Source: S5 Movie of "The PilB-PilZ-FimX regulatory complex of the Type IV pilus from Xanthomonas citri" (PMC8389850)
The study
The authors examine PilB, the ATPase that powers pilus extension, and two cytosolic proteins involved in its regulation, PilZ and FimX (a c-di-GMP receptor), using crystal structures, binding assays, mutants and microscopy of live bacteria. Type IV pili are extendable, retractable surface filaments used for twitching motility.

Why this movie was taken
It belongs to a set of fluorescence time-lapses, each showing one tagged pilus component in cells on a semi-solid medium that allows twitching. Here the chromosomal fimX gene is replaced by an msfGFP fusion in an otherwise wild-type background. The text describes the tag as N-terminal (msfGFP-FimX); the frame label reads "Xac_FimX-msfGFP". Green is the msfGFP signal, reporting FimX; the grey image appears to be phase contrast. Single panel, epifluorescence microscope, KB medium slab with 2 mM CaCl2 (exact slab recipe for this movie unsure). Printed clock (hh:mm) runs from 00:00 to 13:20; 41 frames, so about 20 min apart if evenly spaced. Scale bar 5 µm.

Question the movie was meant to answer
Where is FimX located in the cells, and how does its location relate to cell movement, if at all?

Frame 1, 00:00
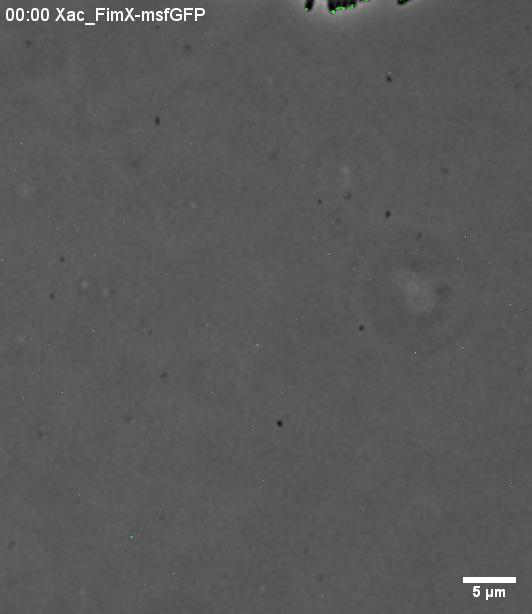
Xanthomonas citri is a rod-shaped plant pathogen that crawls by twitching: it extends type IV pili, they attach to the surface, and their retraction drags the cell forward. The ATPase PilB powers extension by adding pilin subunits at the base of the envelope-spanning pilus machine, and in type IV pilus systems generally a separate ATPase, PilT, drives retraction. FimX, a cytosolic c-di-GMP receptor, is known to bind PilZ, which in turn binds PilB, so FimX could tie second-messenger level to where and when pili are built. Because msfGFP-tagged FimX replaces the native protein, its signal reports where chromosomally encoded FimX gathers, and the movie can test whether that place matches the direction a cell moves.

At the start, the bacteria have barely entered the field. Only the tips of a small, side-by-side group, probably the margin of a colony, reach in at the top, and the medium ahead is uncolonised. FimX is already concentrated in small foci at or near the cell ends facing this open surface. That suits a role at pilus-bearing poles, but the opposite ends lie out of view, so one-pole and two-pole placement cannot be separated, and a single frame shows no movement.

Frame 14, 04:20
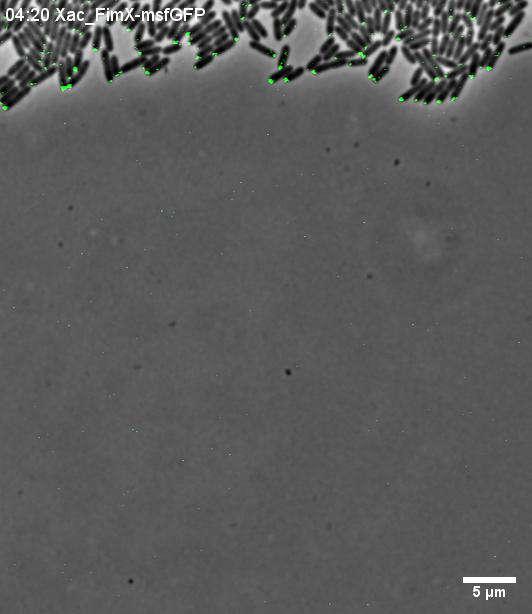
The colony is spreading onto open medium as side-by-side packs of rods, and the cells at its edge carry FimX mostly at the pole facing outward. Whole cells are now visible, and many leading rods have a bright focus at the front end and little or none at the rear, so FimX is largely unipolar there. That settles the placement left open earlier, at least for these cells. Deeper in the colony, foci are fewer or weaker and less consistently oriented.

The front has advanced about 13 µm relative to specks in the medium, since the field drifts the other way, with new packs appearing after about two hours. Loose packs and gaps at the edge fit twitching, but growth behind the front probably also pushes cells outward. FimX at the leading pole would be well placed to promote pilus extension through PilZ and PilB. The pili are unseen, though, so this shows correlation with the direction of advance, not that FimX drives it.

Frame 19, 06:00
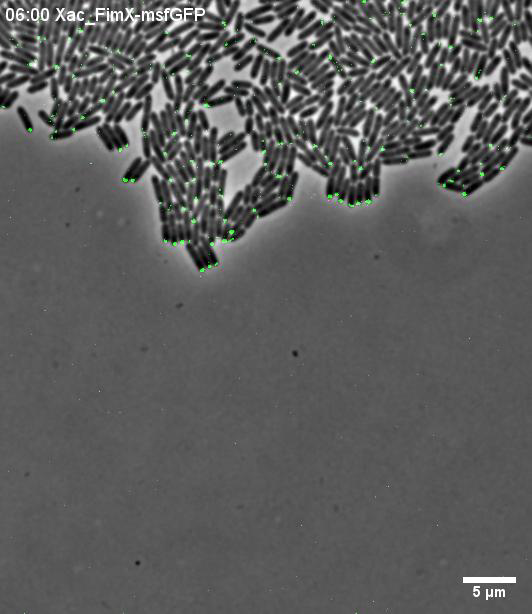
The colony edge has broken into fingers: cohesive packs of aligned rods now advance much faster than the stretches beside them. Corrected for drift, the longest finger's tip lies about 17 µm beyond the foremost cells of 04:20, while one flank gained only a few µm. It began as small packs jutting from the edge; two fingers then lengthened side by side, and one bent toward the other, leaving a gap between them.

FimX stays at the front as the packs rearrange. Nearly every cell in the leading rows carries a bright focus at its outward pole, including the trio now ahead of the longest finger. Behind them, foci are mostly weaker and often lie where two cells meet end to end, so their owner is unclear.

Such uneven advance favours pilus-driven pulling at the tips, with growth probably filling in behind. An alternative for the polarity is inheritance: outward poles may often be old poles that already held FimX.

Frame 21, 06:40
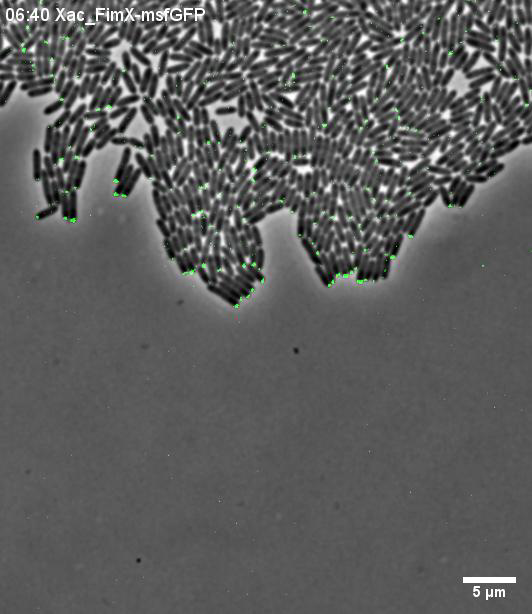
A new finger has become the fastest part of the colony edge. It is not one of the earlier pair: the finger that bent over has now fused with the longest one, largely closing the gap between them, while a front row of about seven rods beside them grew into a broad tongue several rows deep. Corrected for drift, this new second finger's tip gained about 8 µm in 40 min, against roughly 5 µm for the longest finger, and a pack also broke out on one flank. Division of those leaders alone could hardly supply so many cells this quickly, so most probably flowed in from behind, where spaces have closed. Pili could be pulling the front while growth behind adds pressure.

FimX still marks the outward poles of most front-row cells, even as the row briefly split, widened and splayed. The pack at the longest finger's tip turned more obliquely and advanced sideways as well as forward, broadly the way its FimX-bearing poles point. That strengthens the link with direction, although rods pushed along their long axis would move similarly. Interior foci remain sparser and mostly weaker.

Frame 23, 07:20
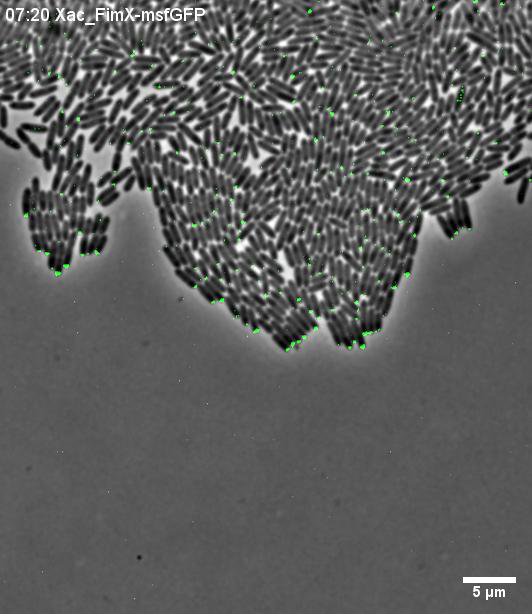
The two fingers are merging into one broad tongue as they advance. Both tips gained roughly 6.5 µm after drift correction, so the second no longer leads. The first finger's tip pack travelled obliquely toward its neighbour, nearly along its rods' long axes, and the bay between them narrowed to a pocket that rods then mostly filled, leaving small gaps and a notch at the tip. Growth alone would hardly fill it within about 20 minutes, so cells probably moved in.

FimX remains at the leading poles of both tip packs, including those that face the other finger across the notch. The two front rods of the smaller flank pack also keep bright leading foci, while followers have widened that pack into a block. Where the fingers have joined, FimX foci are sparse and mostly weaker. Leading position and polar FimX therefore still go together, perhaps because assembly depends on c-di-GMP or pilus activity, but cells cannot be traced well enough to show foci being lost as neighbours close in.

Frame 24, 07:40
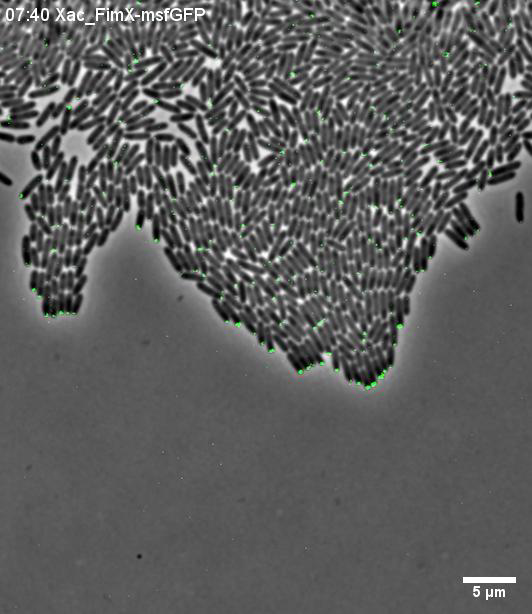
The smaller flank pack is becoming a third finger, and pulling from its front probably contributes. Its tip moved about 3.8 µm in 20 min, matching the second finger, while the first gained about 2.4 µm, so the second leads again. The flank pack's pointed pair and the small block beside it have given way to a compact front of about five rods, most with FimX at the outward pole. Cells have joined it from behind, yet a cell-free hole has opened near its base. Uniform growth pressure would tend to close such space, so active cell movement probably opened it.

In the bay beside this finger, two rods now jut out, each with a bright FimX focus at its exposed pole. On the opposite flank the link looks looser: a small pack swung sideways with little net advance although some of its rods keep polar foci, and a lone rod just beyond the edge has no obvious focus. FimX signal is dimmer across the whole colony in this image, however, so weak or missing foci here need not mean that these cells lost polar FimX.

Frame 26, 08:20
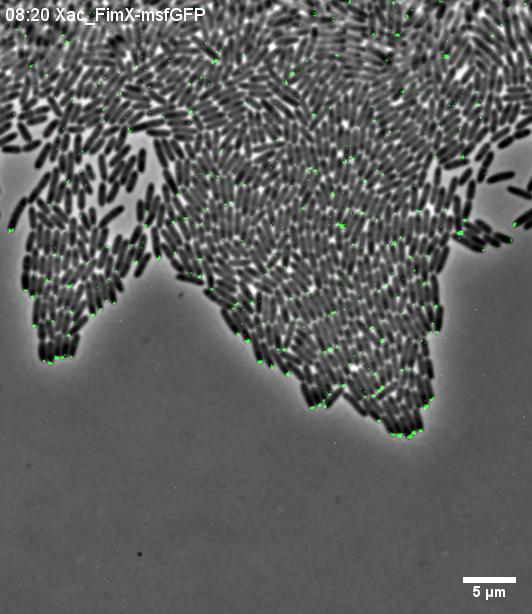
Cells at the fingertips keep moving outward, while the third finger's base loosens into separated rods. After drift correction its tip gained about 4.7 µm in 40 min, slower than its earlier burst, and spaces opened behind it. That fits leaders pulling away, probably by pili, better than growth pressure alone. Its bay-facing flank now bears a stepped row of rods with FimX at their outward poles, and cells bridging to the main tongue have enclosed a pocket behind them.

The second finger travelled about 6 µm and veered away from the first, which gained nearly 4 µm. Their tips are therefore separating again, although their bodies remain joined. FimX still marks both leading fronts.

Beside the third finger, what looks like one rod moved about 3 µm toward its FimX-bearing pole, then nearly stopped, its focus still bright. If it is the same cell, polar FimX may mark the direction of movement without ensuring continuous motion.

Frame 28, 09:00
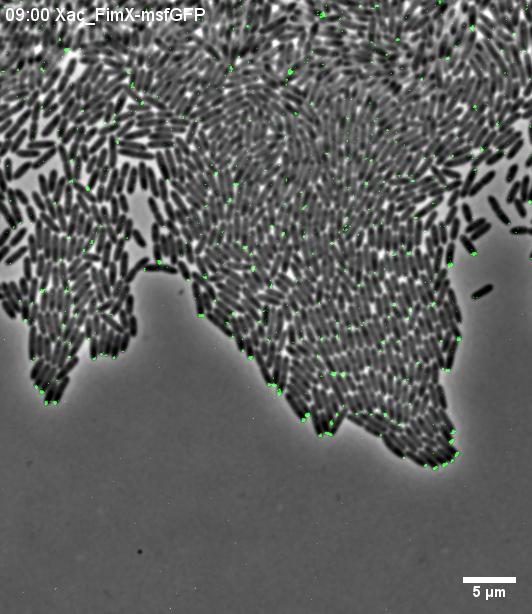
The leading packs keep advancing, and a new one has formed. The stepped rods on the third finger's bay-facing flank have gathered into a compact row of about five, which moved outward roughly 4 µm, level with the third finger's own gain. Most carry FimX at the outward pole, so a side group can become a front with the same polarity. The third finger's tip has meanwhile tapered to about two leading rods, with foci also along one shoulder. The second finger, its poles splayed obliquely, gained about 4.4 µm against 3 µm for the first, and their tips keep separating.

Behind, cells have entered the enclosed pocket and narrowed it.

On the opposite flank, the small pack has scattered, and one rod now lies alone beyond the edge without an obvious focus. Growth pressure could hardly carry it across open medium, so it probably twitched there. Either a visible FimX focus is not needed throughout movement, or its focus dispersed or fell below detection once it moved.

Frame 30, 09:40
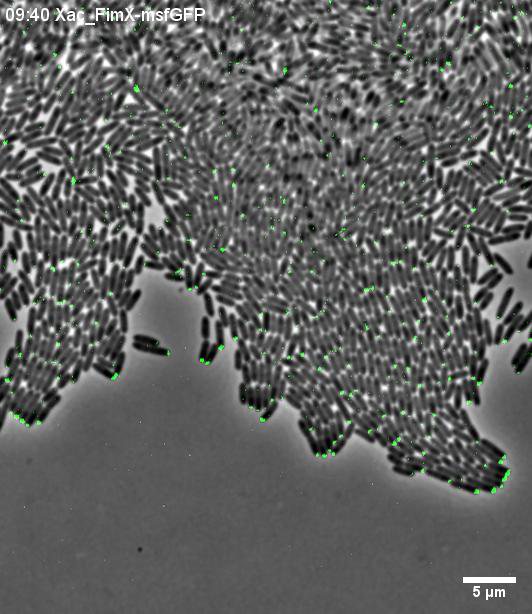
The colony edge is now generating new leaders along its flanks, where small groups break out behind a FimX-bearing pole. On the main tongue's bay-facing side, a smooth edge became a blunt pack of about five rods that jumped roughly 3 µm before slowing. Nearby, what looks like one rod with a persistent bright focus advanced about 4.5 µm toward that pole and now leads a trio.

The compact row beside the third finger did not last as a front. It splayed, and a rod angled into the bay with FimX at its outer pole; two rods now lie free there, one with a bright pole farthest from the colony. Growth pressure cannot easily explain such detachment, so pili probably pulled them.

The second finger moved about 5 µm while turning sideways, and its foci face the new heading. Deep in the colony, blurred, dark-spotted patches suggest crowded cells are tilting or piling up, probably from growth pressure.

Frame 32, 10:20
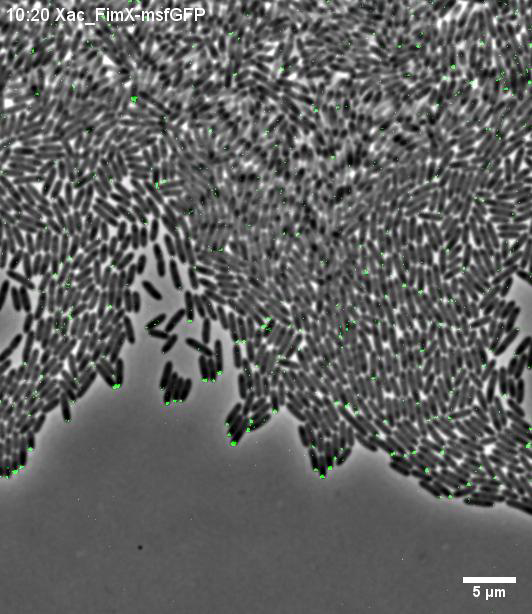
The bridge of cells at the head of the bay has broken up, and some of its rods have probably moved forward to form a detached pack. The pocket behind it now opens into the bay. Within 20 minutes a loose scatter gave way to about five side-by-side rods in open medium, beside the persisting trio. No continuous colony mass lies directly behind either group, so pilus pulling explains their arrangement better than growth pressure. FimX marks most of their outward poles, whereas many scattered rods behind have weak or no visible foci. Polar FimX may therefore be favoured in leading cells, though individuals cannot be traced.

The main tongue's blunt flank pack turned into the bay, moving about 3.5 µm toward its new FimX-bearing front. The third finger gained roughly 5 µm and the first about 2 µm; the second finger's tip has left view. By contrast, a pair on the third finger's flank advanced only about 1 µm despite bright foci, again showing that polar FimX does not ensure rapid movement.

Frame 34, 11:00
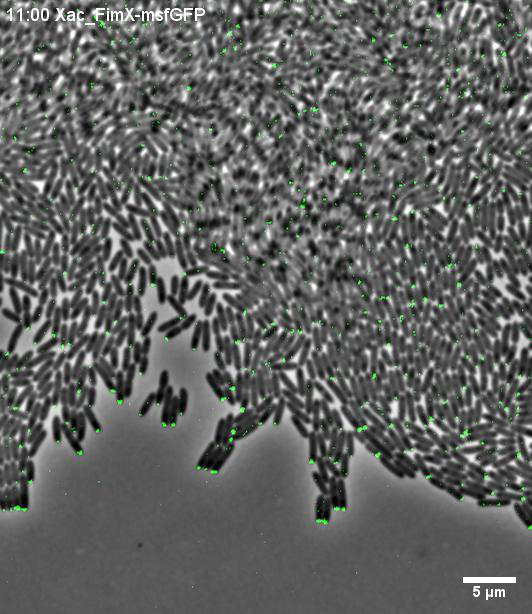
The leading packs are now drawing out ahead of the cells behind them. A stalk loosened by gaps trails the main tongue's narrowest projection, whose broad wedge has become two stepped pairs about 4.5 µm farther out. The blunt pack, now a FimX-tipped front on a narrow neck, moved about 3.6 µm obliquely along its rods. The detached pack supplies the cleanest evidence for pilus pulling: it advanced about 2 µm toward its FimX-bearing poles, though staggered, with no colony behind to push it.

Beside the third finger, a lone jutting rod was joined by others, making a splayed pack about 3.3 µm farther out. The trio's rods instead appear to have turned and rejoined the main tongue, their foci facing it, so FimX-bearing poles need not point to open medium.

Deeper in, many rods appear as short, dark profiles, already clear at 10:40, while rods at the edge keep their full length. Crowded cells there are probably tilting or layering as growth outpaces spreading. The sudden interior blur at 11:00 probably includes a change of focus, so it does not by itself show that layering has spread.

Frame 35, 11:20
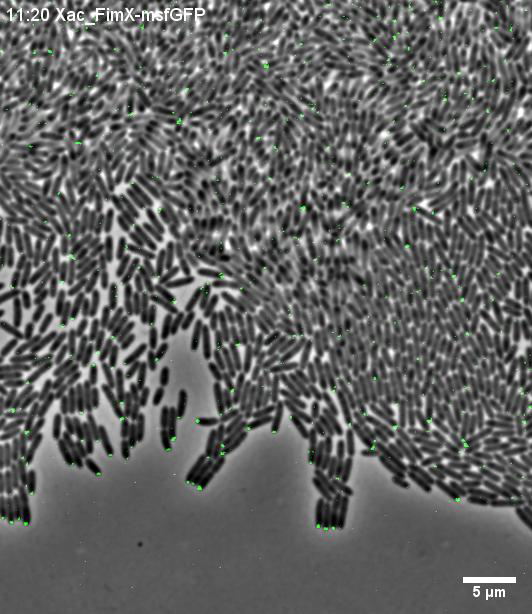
Small packs on both sides of the bay are surging out as cells behind fill its head, and FimX still marks most leaders. The group on the third finger's side that ended in one bright rod has become a column reaching about 5 µm farther, the fastest local advance. Its foremost poles carry only weak FimX and brighter foci lie behind, so rods have probably overtaken one another, and focus brightness again fails to predict speed.

The detached pack is stretching: two FimX-tipped leaders moved about 2 µm while companions lagged, favouring self-powered pulling. The main tongue's projection gained under 1 µm, but its stepped pairs evened into four rods abreast, with FimX at most of their outward poles. A lone rod now juts sideways near the blunt pack with FimX at its free pole, so polarity need not match the colony's overall heading.

In the crowded interior, now sharper, many cells still show as short, dark profiles among longer rods. That foreshortening in a clear image supports tilting or local layering more firmly than blur could.

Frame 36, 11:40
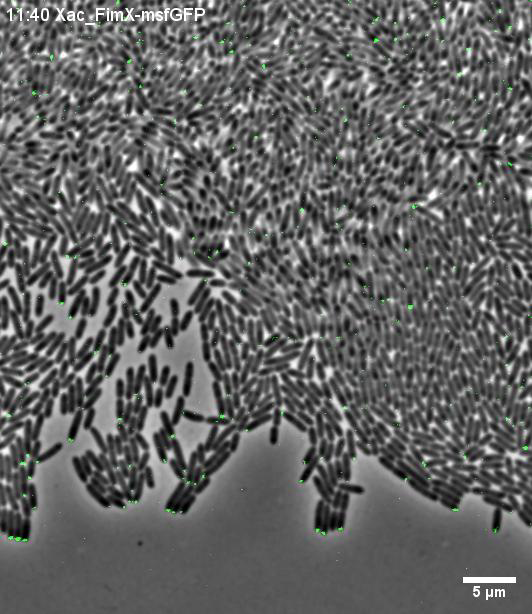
The small packs in the bay are gathering into larger groups. On the third finger's side, the fast column and its neighbours have converged into a fan reaching about 3 µm beyond the previous foremost rod. FimX marks several outward poles at its centre, but is faint or undetected on many flank rods. The blunt pack also moved about 3 µm along its rods' long axes, its bright poles leading. Rods from the detached pack probably joined its flank, since similar rods now lie there, so that pack's independence was temporary. Gaps behind the fan suggest that pilus pulling contributes more than pressure from growth.

By contrast, the main tongue's projection gained under 0.5 µm despite bright leading foci, so polar FimX again fails to predict speed. On the opposite flank, a rod now juts into open medium with FimX at its free pole. The rod spanning the bay lacks a bright free-pole focus; if it is the earlier sideways rod, FimX has moved or dimmed, but its identity is uncertain.

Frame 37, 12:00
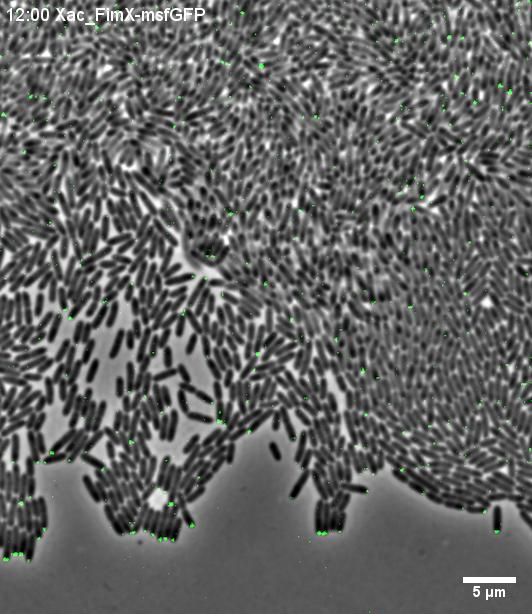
The two packs on either side of the bay have merged into one front, joining the third finger's side to the main tongue. The fan advanced about 2.6 µm and the blunt pack about 2.8 µm, swerving toward the fan roughly along its rods. Where they met they enclosed a small cell-free hole, while loose, variously angled rods remain behind. With so much open space there, growth pressure is unlikely to be the main drive, and pilus pulling by the front is more probable.

The blunt pack's front widened to about seven rods abreast, nearly all with FimX at the outward pole, and a rod splaying from its side also has a bright free pole. The third finger gained about 1.9 µm. The main tongue's projection and the lone rod on the opposite flank barely moved despite bright foci. A rod near the projection's base detached and moved about 1.6 µm without an obvious focus.

Deeper in, a dark, rounded patch of cells now has a sharp rim, so local layering remains plausible.

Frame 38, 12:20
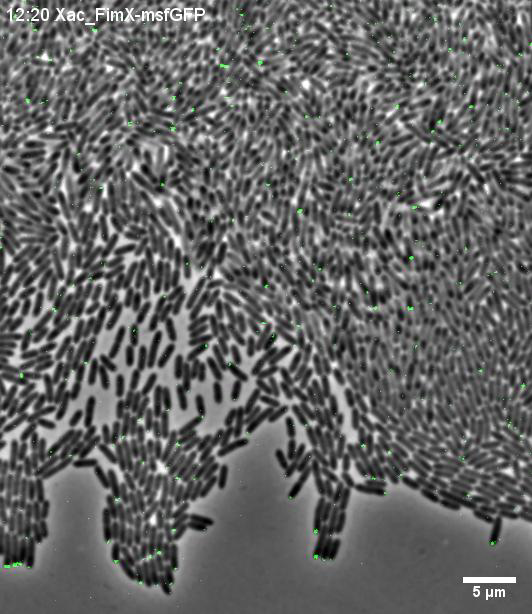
The merged front is surging as one rounded lobe, gaining about 5 µm in 20 min, roughly twice its recent rate, and becoming the farthest-advanced part of the visible edge. Rods have nearly closed the enclosed hole, while looser, mostly forward-aligned rods trail behind. That thin supply makes growth pressure an unlikely main drive, so pilus pulling, with followers streaming in, is more probable.

FimX still marks some outermost poles, but weakly, and a brighter row lies some 3 µm behind the tip. The earlier leaders may have been overtaken, or FimX may have dimmed in them; individuals cannot be matched.

The main tongue's projection, long stalled with bright foci, moved about 2.4 µm, and the lone rod on the opposite flank about 1 µm, both toward FimX-bearing poles. The third finger gained only about 0.5 µm despite bright foci. Polar FimX therefore persists through pauses and bursts, perhaps marking readiness more than activity.

The dark rounded patch is gone, so any layering there was temporary.

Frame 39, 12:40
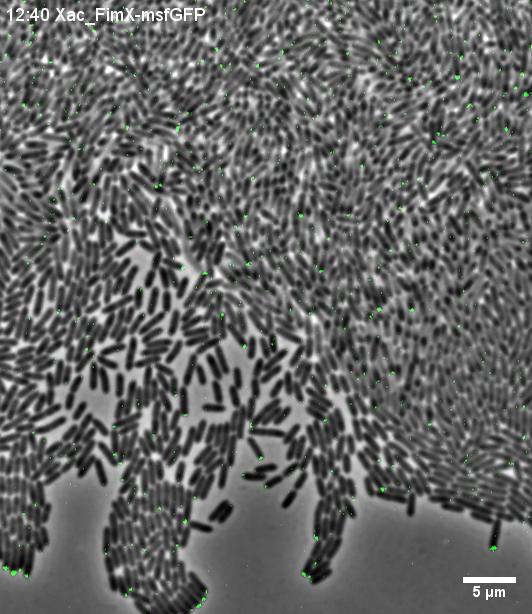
The merged lobe is turning as it advances. Its front has swung into the bay toward the main tongue, extending about 3 µm sideways while its foremost rods reach the limit of view. FimX is again bright at several outward poles and faces the new heading. The weak signal at the tip at 12:20 was therefore no lasting loss for the front as a whole, although different rods may now lead. Uneven pilus pulling across the front is a plausible cause of the turn.

The main tongue's projection moved about 2.5 µm and curved toward the lobe, also with FimX at its leading poles. Behind both fronts, the bridge loosened into variously angled rods, some newly in the bay with a focus at one end. Near the lobe's flank, a pair lies free without obvious foci, probably the earlier sideways pair. Such scattering favours active motility over growth pressure, but again does not require a visible FimX focus in every moving cell.

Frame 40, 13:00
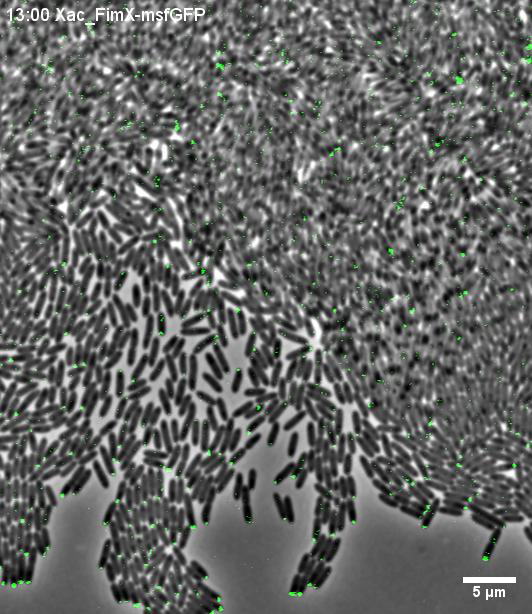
Followers are spreading through the loosened bridge while both fronts keep moving, so the colony is supplying its leaders with a loose stream of cells, not a packed, pushing column. Rods now occupy much of the open space behind the lobe, including the gap toward the third finger. They probably moved in by twitching, since spaces remain between them, though division adds some cells.

The lobe's bay-facing corner advanced about 2 µm obliquely, with FimX at its outer poles. Behind it, rods splay around a small gap, consistent with uneven pulling across the front. The main tongue's projection also gained about 2 µm, still slanting toward the lobe and led by bright FimX poles, so the space between the two fronts shrank from about 9 to under 7 µm. The lone rod on the opposite flank moved about 1 µm toward its FimX focus, whereas the third finger gained under 1 µm despite bright foci.

Free rods in the bay have regrouped, some with only weak foci. More foci appear in the interior, but the blur there suggests a focus or signal change, so new FimX clustering cannot be inferred.

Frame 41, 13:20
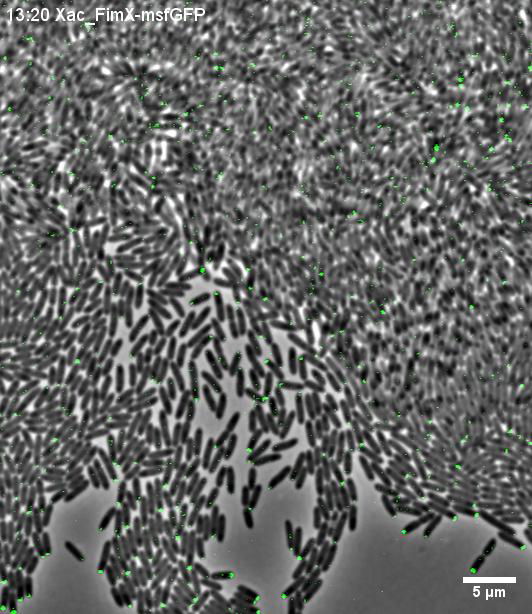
The fronts on either side of the bay keep converging, while single cells continue to leave the colony. The lobe's bay-facing corner moved about 3.5 µm sideways with FimX at its outer poles, and the main tongue's projection reached the limit of view, narrowing the gap between them from about 7 to under 3 µm. What looks like the earlier free pair moved nearly 3 µm and joined the projection's flank, a bright focus leading. The third finger sped up to about 2.5 µm in 20 min. A new free rod, of uncertain origin, lies between lobe and third finger with a weak FimX focus at one pole.

The lone rod on the opposite flank moved about 1.7 µm toward its focus and separated from the edge. It is now about 4 µm long and pinched at mid-length, with a bright focus only at its outer end, so it is probably dividing as it twitches.

Growth pressure cannot easily move detached cells, so twitching is likely. Across the movie, FimX usually marks the leading pole of front cells without predicting speed. That fits positioning or licensing pilus assembly through PilZ and PilB, but unseen pili leave cause untested.

